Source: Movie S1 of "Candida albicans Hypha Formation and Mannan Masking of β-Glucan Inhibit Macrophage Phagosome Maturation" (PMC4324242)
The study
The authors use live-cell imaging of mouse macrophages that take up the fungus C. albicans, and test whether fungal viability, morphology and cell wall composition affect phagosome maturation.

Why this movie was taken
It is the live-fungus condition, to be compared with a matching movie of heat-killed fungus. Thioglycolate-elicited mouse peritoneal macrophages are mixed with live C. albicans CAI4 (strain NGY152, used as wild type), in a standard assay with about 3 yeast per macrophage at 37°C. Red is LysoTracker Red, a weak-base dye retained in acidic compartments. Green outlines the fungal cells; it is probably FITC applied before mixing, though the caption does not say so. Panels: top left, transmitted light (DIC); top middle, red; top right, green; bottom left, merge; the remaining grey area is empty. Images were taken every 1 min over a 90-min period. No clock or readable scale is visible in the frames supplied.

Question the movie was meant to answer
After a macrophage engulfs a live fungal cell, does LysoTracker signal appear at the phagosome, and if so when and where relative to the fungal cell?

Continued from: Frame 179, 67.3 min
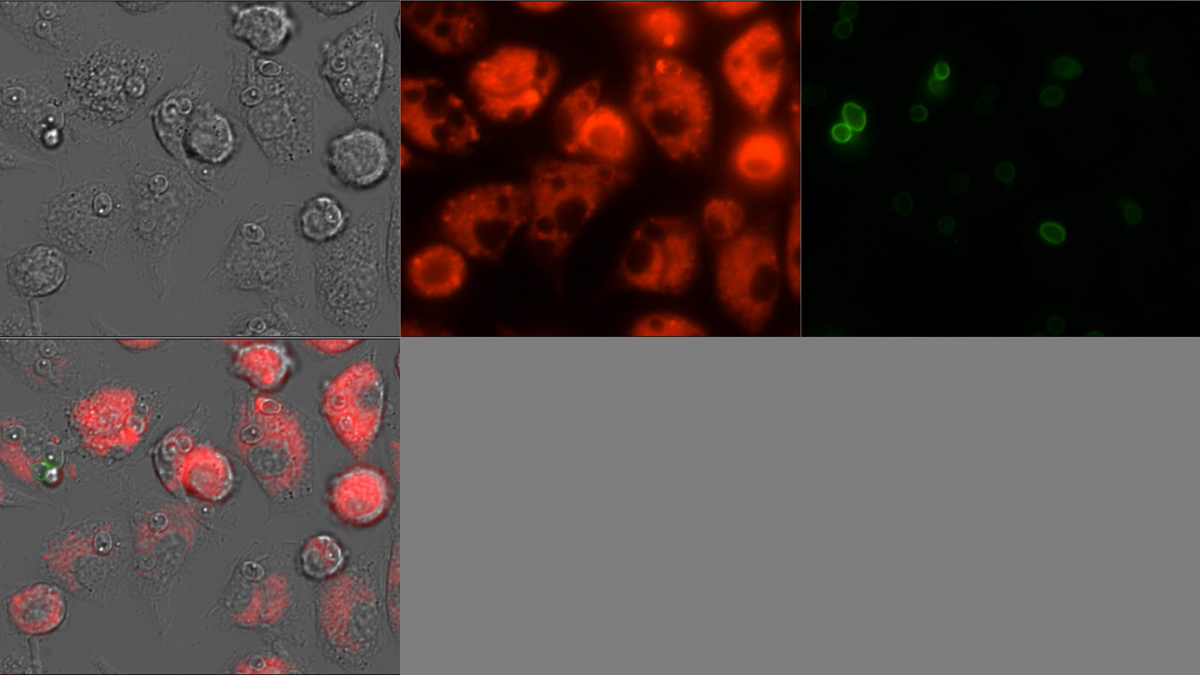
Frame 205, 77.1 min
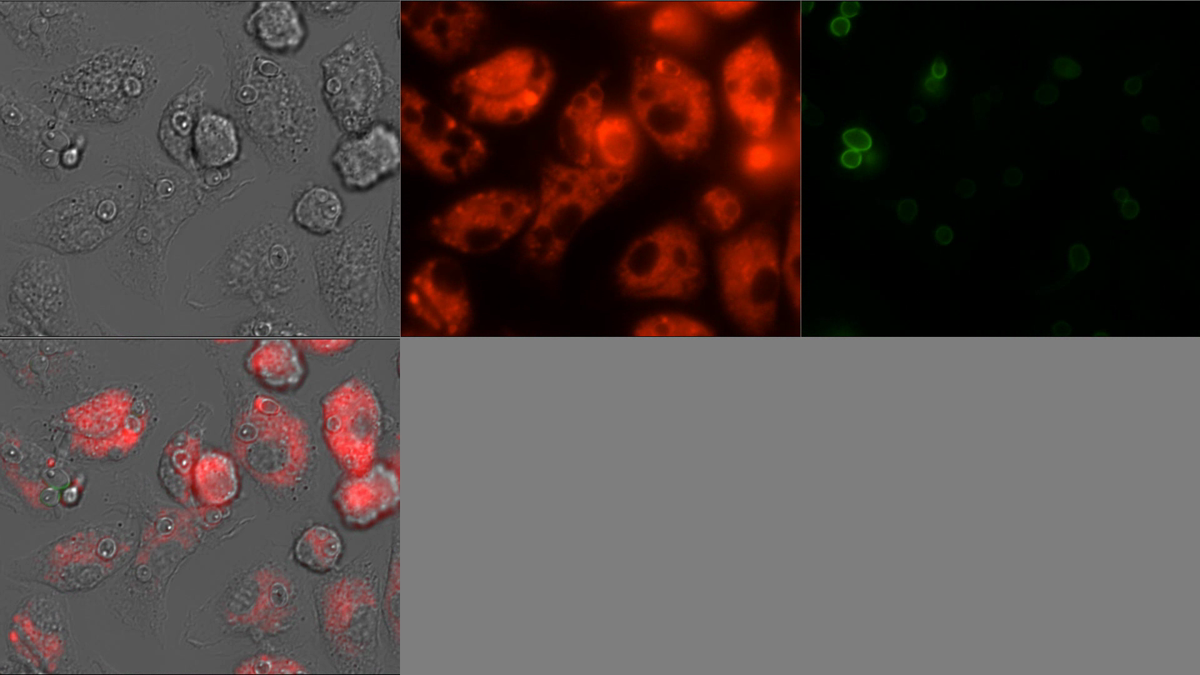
The left-edge macrophage now surrounds the bright-walled yeast pair. Cell and pair shift together, and each wall stays matched to a sharp LysoTracker-poor gap with bright puncta alongside, yet the walls do not dim as engulfed yeasts elsewhere did. Either the cups have not sealed or these phagosomes have not acidified, so nearby acidic vesicles do not ensure an acid compartment. The larger yeast of the pair appears to carry a tube, and the third, refractile yeast beside them has a lengthening germ tube.

The leftmost rounded macrophage flattens from about 70 min, and spreading resolves its uniform glow into granules and elongated bright compartments around dark gaps. No fungal wall clearly matches them, so its earlier brightness was largely thickness.

The central yeast's LysoTracker cap and rim persist. Flashes continue in the elongated macrophage and the central cell's second yeast at about 72–74 min. The lower macrophage's yeast dims at 72.6, and by 77 its labelled tail is visible again along a LysoTracker-poor band, so a fungal filament probably runs through this cell.

The large right-hand macrophage becomes lobed against its neighbour from about 73 min. Its LysoTracker signal contracts to a blurred central spot, suggesting retraction or lifting out of focus; no rupture is evident.

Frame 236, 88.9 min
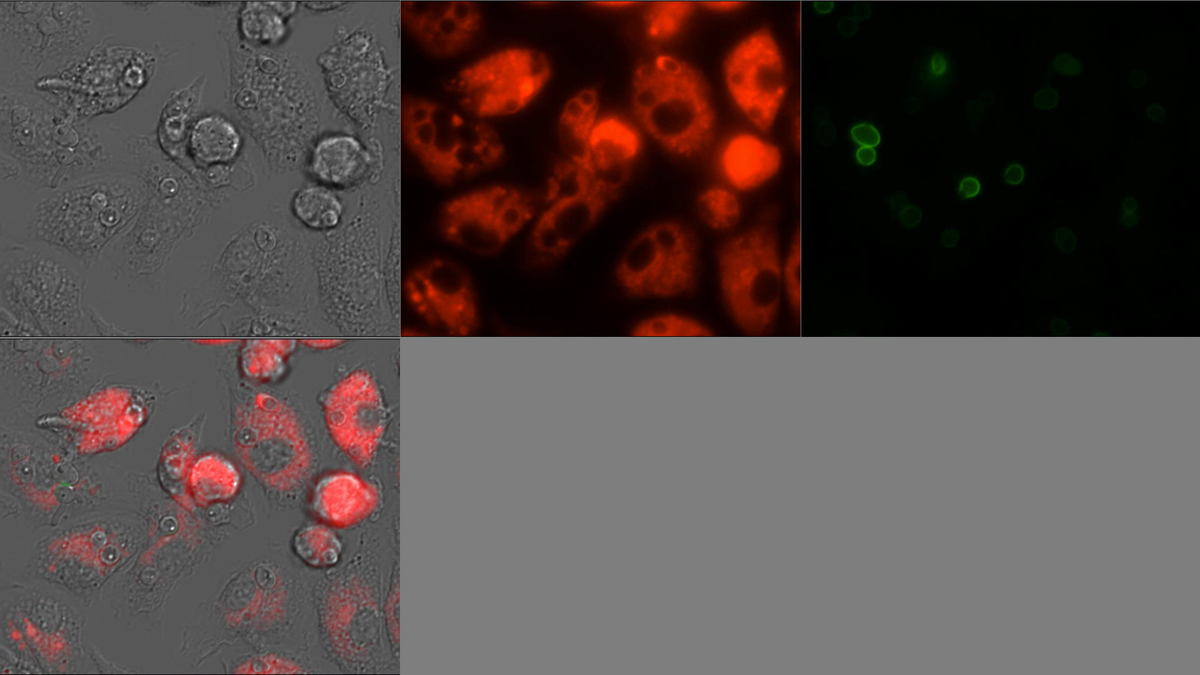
At least one live yeast has made a hypha that distorts its host. In the large granular macrophage at upper left, a tube with little wall label projects beyond the cell from about 80 min and clearly by 88.9, with the labelled yeasts at the cell's opposite end. It continues the LysoTracker-poor band that already curved through this cell, and the band shortens as the tube is exposed, which suggests that the cell body is also retracting; whether membrane still covers the tip is unclear. One yeast wall in this cell has stayed bright since 59 min, as if its phagosome no longer acidifies.

The macrophage below the left-edge pair engulfs the refractile yeast with its germ tube. That yeast moves down to the cell at 84–86 min, its wall dims by 87.4, and two dim walls and two unfilled gaps lie there by 88.9. The pair's own walls stay bright and their gaps unfilled.

The central yeast's cap and rim persist. In the second-from-left macrophage one yeast, faint since about 33 min, flashes at 78.3 and again at 88.1, and another switches three times after 82; neighbours and outlines do not change with them. Recurrent brief loss of acidity fits, if the label is FITC. The large right-hand macrophage rounds up, intensely LysoTracker-positive, so its acidic compartments remained intact.

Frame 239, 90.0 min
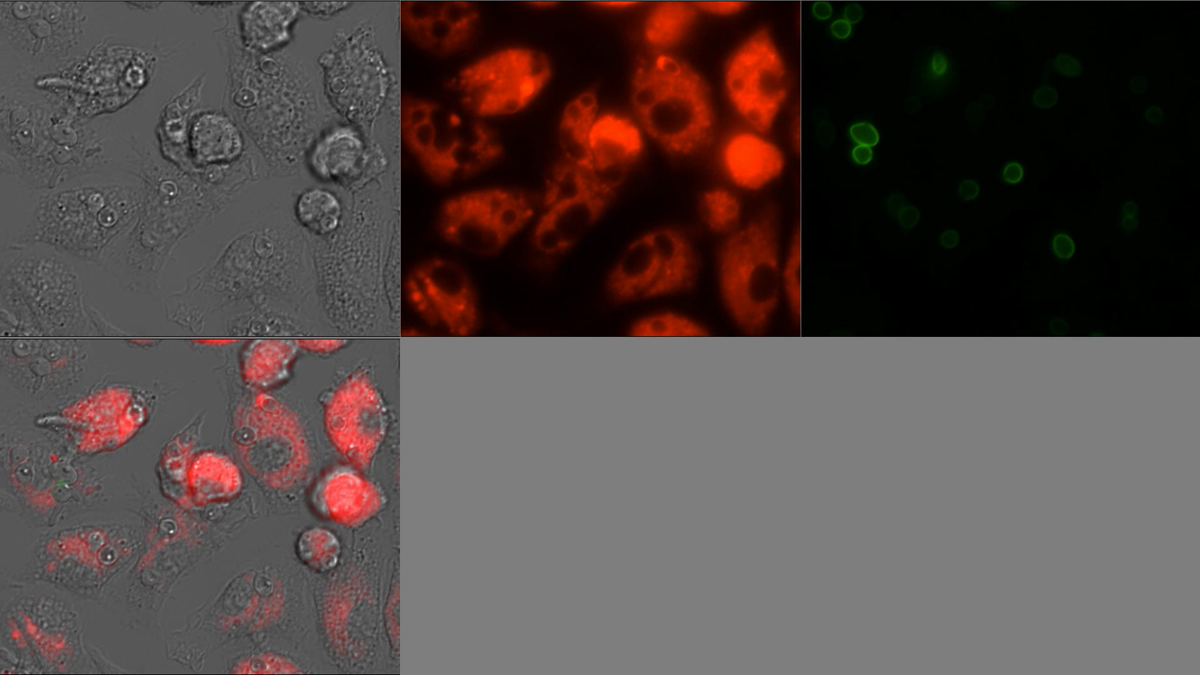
The macrophages change little in this last minute, and most compartments holding live yeast still have not filled with LysoTracker. In the lower macrophage, the yeast's wall brightens abruptly while its gap stays dark. In the second-from-left macrophage, one bright-walled yeast dims just as fast. Such opposite, reversible swings fit single phagosomes losing and regaining acidity better than a shared focal shift, if the label is FITC. The left-edge pair keeps bright walls and unfilled gaps.

The central yeast keeps its LysoTracker cap and thin rim, still about 1.6 times the surrounding cytoplasm. The hypha still projects from its host at much the same length, as expected over one minute. The host keeps its LysoTracker signal, so gross loss of acidic compartments is not evident.

For this movie, then, LysoTracker appears mainly as a border around a minority of yeasts, most convincingly the central one from about 19 min. The fungal walls suggest that acidification after uptake is commoner and faster than LysoTracker shows, but often not stable. The heat-killed comparison is needed to show how far fungal viability is responsible.

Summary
Macrophages wrap live *C. albicans* in membrane, and the resulting phagosome normally acidifies as it gains proton pumps and fuses with acidic vesicles. At 0 min most yeasts lay outside the cells. Captures were staggered, from the small rounded cell (4–6 min) to the upper-right cell (40–45 min) and a germ-tubed yeast (84–87 min). Typically a LysoTracker-poor gap opened around a bright wall, then the wall dimmed. In nine captures followed, total wall signal fell about 4- to 13-fold within roughly 1–4 min while outlines stayed sharp and free yeasts stayed bright. If the label is FITC, this is acid quenching, not focus.

LysoTracker gathered unevenly. The central yeast gained a bright polar cap and thin rim from about 19 min; most other gaps stayed dark or thinly bordered. From about 20 min, and often after 48, single dimmed walls flashed bright for one to a few minutes. Fungi grew throughout: a free germ tube by 20 min, probable filaments inside macrophages from 36–50 min, and a hypha projecting from one host from about 80 min.

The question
This movie answers partly. LysoTracker does appear at some engulfed live yeasts, as a border or cap rather than a fill. The clearest case is the central yeast: a passing spot at 16.6 min, then a cap 1.6–1.9 times the cytoplasm from about 19 to 90 min. Its sealing time is unknown, so the delay cannot be measured. Most other gaps stay dark, but dark does not mean neutral: many hold dimmed walls, and the yeast itself fills the space. Wall dimming puts probable acidification within minutes of uptake, matching a median of 2 min for *C. albicans* in similar macrophages [PMC9589029]. The left-edge pair never dimmed (60–90 min), so it was probably unsealed or not acid. In the companion heat-killed movie, engulfed yeasts dim too, but many fill brightly with LysoTracker; dead cells may also bind the dye, so filling is not purely a pH readout.

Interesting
1. Dimmed yeasts flash individually, for example in the second-from-left cell at 78.3 and 88.1 min, while neighbours stay dim. Brief proton leaks that reseal would explain this; such pH flashes occur during hyphal expansion [PMC6134096]. Confidence is moderate, because the label's identity is inferred. Ratiometric pH imaging every few seconds, with a yeast-locked mutant, would test it.

2. Fungi seem to grow inside intact hosts. In the lower macrophage a labelled tail (36–50 and 76–84 min) follows a LysoTracker-poor band, and in the upper-left cell a similar band (from about 50 min) becomes the projecting hypha. One yeast there stays bright after 59 min, as if acidity were lost for good. I am confident of the projecting hypha, less so of the leak. A membrane dye and a preloaded lysosomal dye would show whether the phagosome tears.

3. The central yeast behaves unlike its neighbours: its wall signal is a blurred disc that fades steadily without flashes, and it alone keeps strong LysoTracker. It may have been killed, resembling the heat-killed yeasts, or may simply sit higher. Confidence is low. A fungal viability reporter would decide.

